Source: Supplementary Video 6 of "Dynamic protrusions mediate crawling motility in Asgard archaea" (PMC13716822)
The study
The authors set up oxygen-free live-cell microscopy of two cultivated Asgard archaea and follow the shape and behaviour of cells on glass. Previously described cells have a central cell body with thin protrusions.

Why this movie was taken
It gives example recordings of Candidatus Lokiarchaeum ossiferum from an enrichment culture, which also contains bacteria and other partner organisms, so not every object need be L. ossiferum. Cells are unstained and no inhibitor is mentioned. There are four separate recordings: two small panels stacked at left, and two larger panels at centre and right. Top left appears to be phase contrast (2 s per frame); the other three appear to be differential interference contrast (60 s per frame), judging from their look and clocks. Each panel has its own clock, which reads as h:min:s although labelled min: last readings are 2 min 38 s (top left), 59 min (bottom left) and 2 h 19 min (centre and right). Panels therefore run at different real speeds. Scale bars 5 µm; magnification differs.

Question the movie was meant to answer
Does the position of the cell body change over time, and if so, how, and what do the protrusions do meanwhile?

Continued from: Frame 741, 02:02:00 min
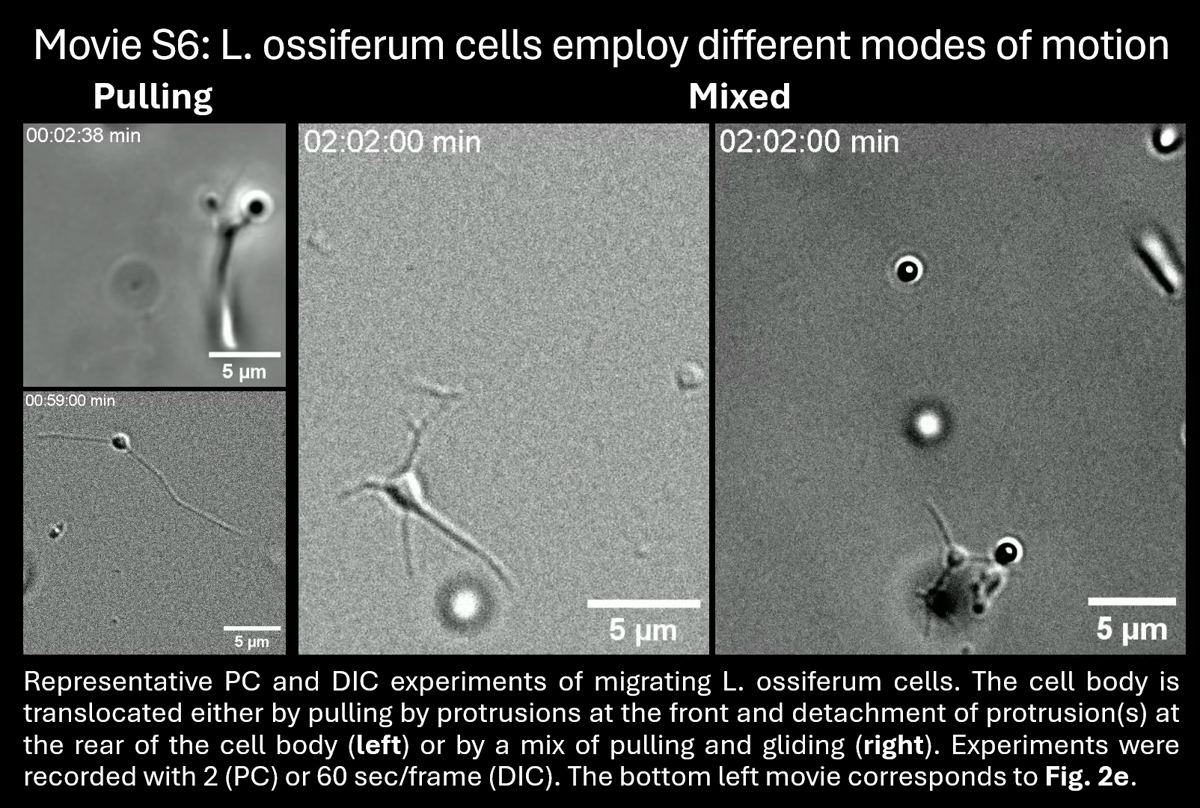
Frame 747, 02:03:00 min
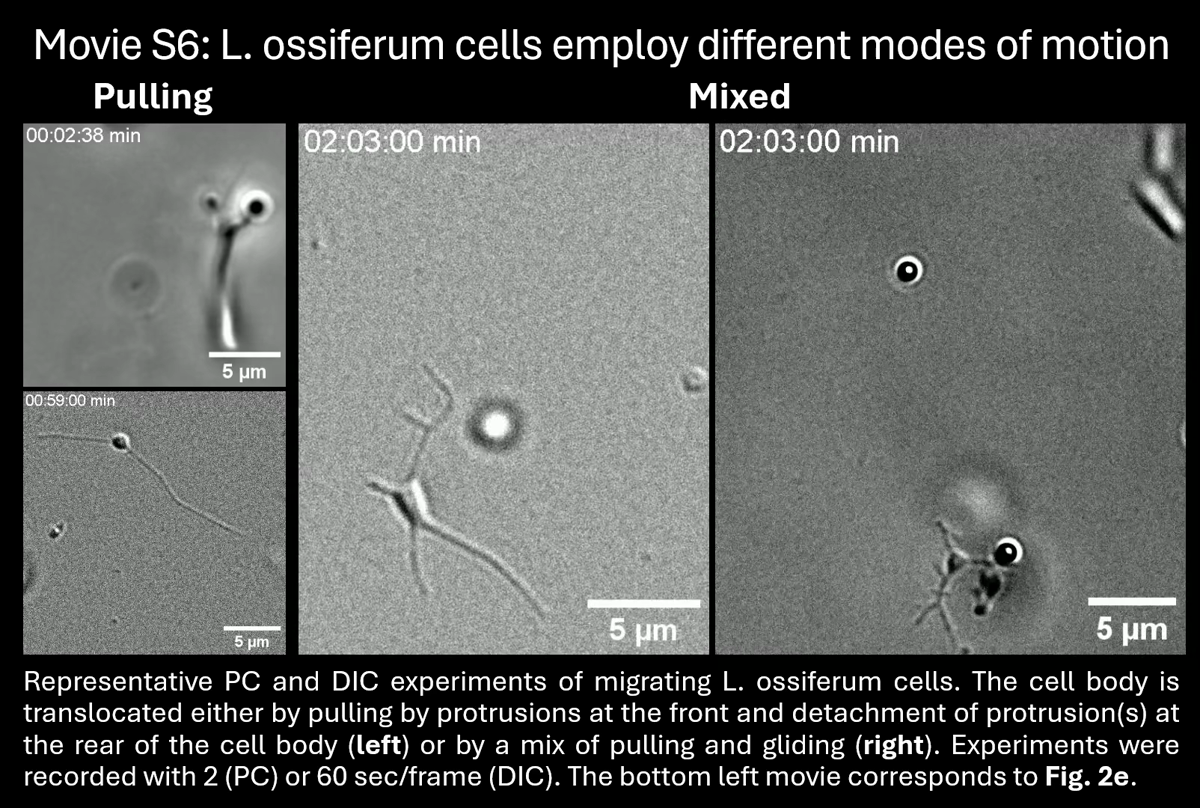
The central cell extends its lower-right arm without moving its body far, so this arm still looks exploratory rather than load-bearing. Its tip reaches roughly 2 µm further, making the arm nearly 7 µm long, while the previously straight shaft takes on a gentle curve. That bend suggests little tension, although flow could also bow a loosely held arm. The left arm shortens by about 1 µm and the upper arm redraws its branches, so growth and retraction again run in parallel. The body moves about 0.5 µm downward, roughly half of which may be drift shared by a nearby particle.

The right-hand cell pulls in its upper arm by about 1.4 µm, and a small side twig appears on it. The strand to the fixed sphere persists and looks thicker, supporting an anchor there. With the obscuring particle gone, a lower process about 5 µm long with forked branches is visible; how much of it is new cannot be judged. The body shifts only about 0.3 µm, probably held between these contacts.

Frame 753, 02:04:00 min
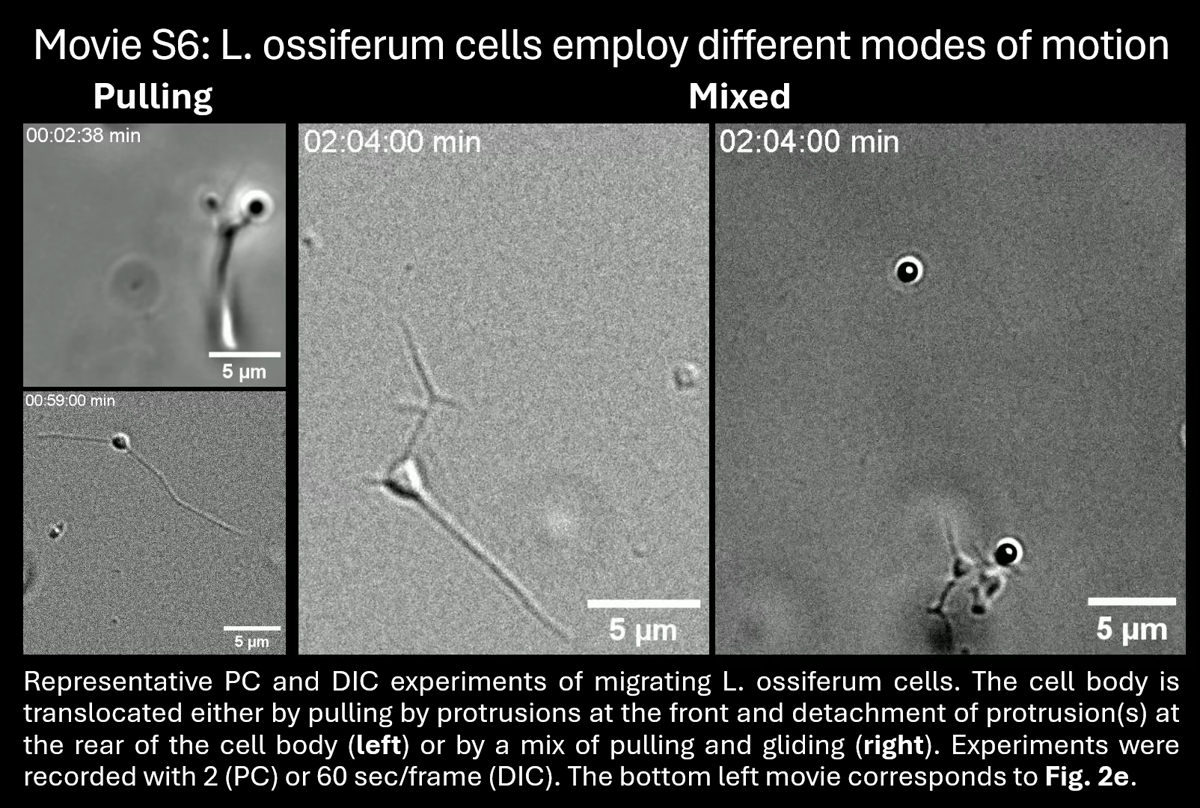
The central cell settles between two opposed arms after losing a third. The short lower process, about 3 µm long, is no longer visible, and the body shifts roughly 0.9 µm away from where it was, toward the upper arm (drift shared by nearby particles subtracted). The lower-right arm loses its curve, reaches nearly 2 µm further to about 9 µm, and looks thicker near the body. The upper arm's tip also moves outward by about 2 µm. A released lower tether would let opposing tension straighten the cell this way, but the process may instead have been retracted or folded against the longer arm. I called the lower-right arm exploratory; it now looks taut, though it is clearly not pulling the body toward its tip.

The right-hand cell's body moves about 0.5 µm toward the clump as its upper arm straightens and extends. Its distinct strand to the sphere gives way to irregular links near the clump, so that anchor has probably been remodelled. Out-of-focus material hides the lower process again.

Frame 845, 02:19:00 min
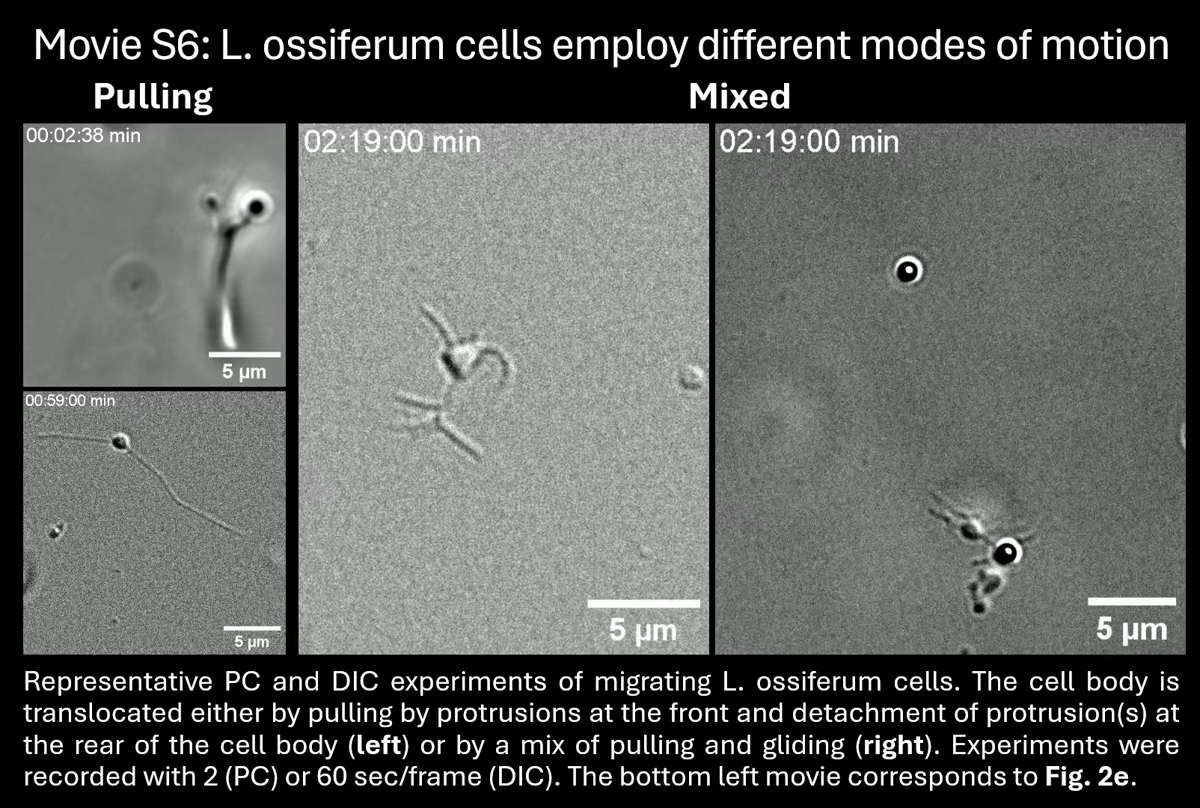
The central cell's long lower-right arm finally carries the body. By 2:06 the body has moved about 4 µm along it and by 2:08 about 6 µm, shortening the stretch ahead from about 10 to 4 µm while the upper arm stretches out behind, so my view that this arm was not pulling held only until 2:04; gliding along it also fits. Within the next minute that arm is gone and the body has shot back more than 5 µm toward the upper side, while the upper arm's far end hardly moves and its end curls over. Lost front grip and recoil along the anchored upper arm would do this, or active retraction. The cell then becomes a flat star and creeps another 3 µm upward, ending between a hooked arm, probably slack, and branches left below.

The right-hand cell stays tethered near the fixed sphere. It grows an upper arm to nearly 7 µm by 2:11 without following it, and loses it by 2:13. A straight strand then links body and sphere at 2:16; as the regrown arm shortens, the body returns about 1.3 µm.

Together, the recordings show bodies travelling along remodelling protrusions, sometimes reversing; force and actin's role remain unmeasured.

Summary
*L. ossiferum* cells extend, branch, bend and withdraw thin protrusions while a small body shifts among them. Bodies often stay put when opposing arms remain, and move when that arrangement changes. The left DIC cell travels about 13 µm between 6 and 16 min, including a 4 µm jump by 9 min after its lower process shrinks. It then reverses by about 3 µm between 38 and 41 min, mostly in one 2.4 µm step at 40–41 min as its long fork-side arm comes loose. The phase-contrast cell darts about 6 µm along its inner process, starting at 1:56 on its own clock. The central cell mostly remodels in place until 38 min, then moves its body along its arms, most clearly at 1:34–1:37, 1:49–1:52 and 2:04–2:08, and shoots back more than 5 µm by 2:09. The right-hand cell moves about 4.5 µm at 29–30 min, travels steadily from 58 min to 1:07, and covers about 11 µm after 1:42. It ends tethered near the lower sphere. Tension with release, plus gliding, probably explains most of these movements.

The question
Yes, the body changes position, so the movie answers the first part clearly and the mechanism only partly. Movement is intermittent and sometimes reverses. Protrusions grow ahead, straighten, shorten, or trail behind and disappear. Loss or shrinkage of a rear process followed by travel is best seen in the left DIC cell (6–9 and 38–41 min) and the phase-contrast cell (1:56–2:06). Travel with a rear strand still extended is best seen in the right-hand cell (58 min–1:01) and the central cell (1:34–1:37 and 2:04–2:08), and supports gliding or front pulling. Losing the front arm coincides with a backward jump in the central cell (2:08–2:09). Many arms grow or vanish without transport. Force, adhesion and actin's role are not measured, and these are selected examples.

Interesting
1. The central body advances nearly 5 µm at 1:34–1:37 while the fork stays fixed, and the lengths ahead and behind still total roughly 8.5 µm. The body may slide along one continuous, anchored strand. Moderate confidence, because a new tether could look the same. Bleached marks on labelled membrane or Lokiactin, imaged every second, would distinguish these.

2. Abrupt jumps stand out from gradual travel. The phase-contrast body moves about 3 µm in 4 s, the left DIC body 2.4 µm between 40 and 41 min and then almost nothing for four minutes, and the central body more than 5 µm between 2:08 and 2:09. The right-hand body instead advances about 0.5 µm per minute from 58 min to 1:07. Elastic recoil and slower active transport may coexist. The difference is clear, but its cause is uncertain and minute sampling hides how fast the DIC jumps really are. Laser cutting of single arms, imaged every second, with and without the actin drug Swinholide A, which a companion movie's caption reports makes protrusions curved and wavy at higher doses, would test it.

3. The right-hand cell gathers against one sphere at 32 min and settles near another by 1:52. The spheres may be anchors or metabolic partners. Low confidence, from one cell. Identifying them by FISH and comparing contact times with inert beads would test this.

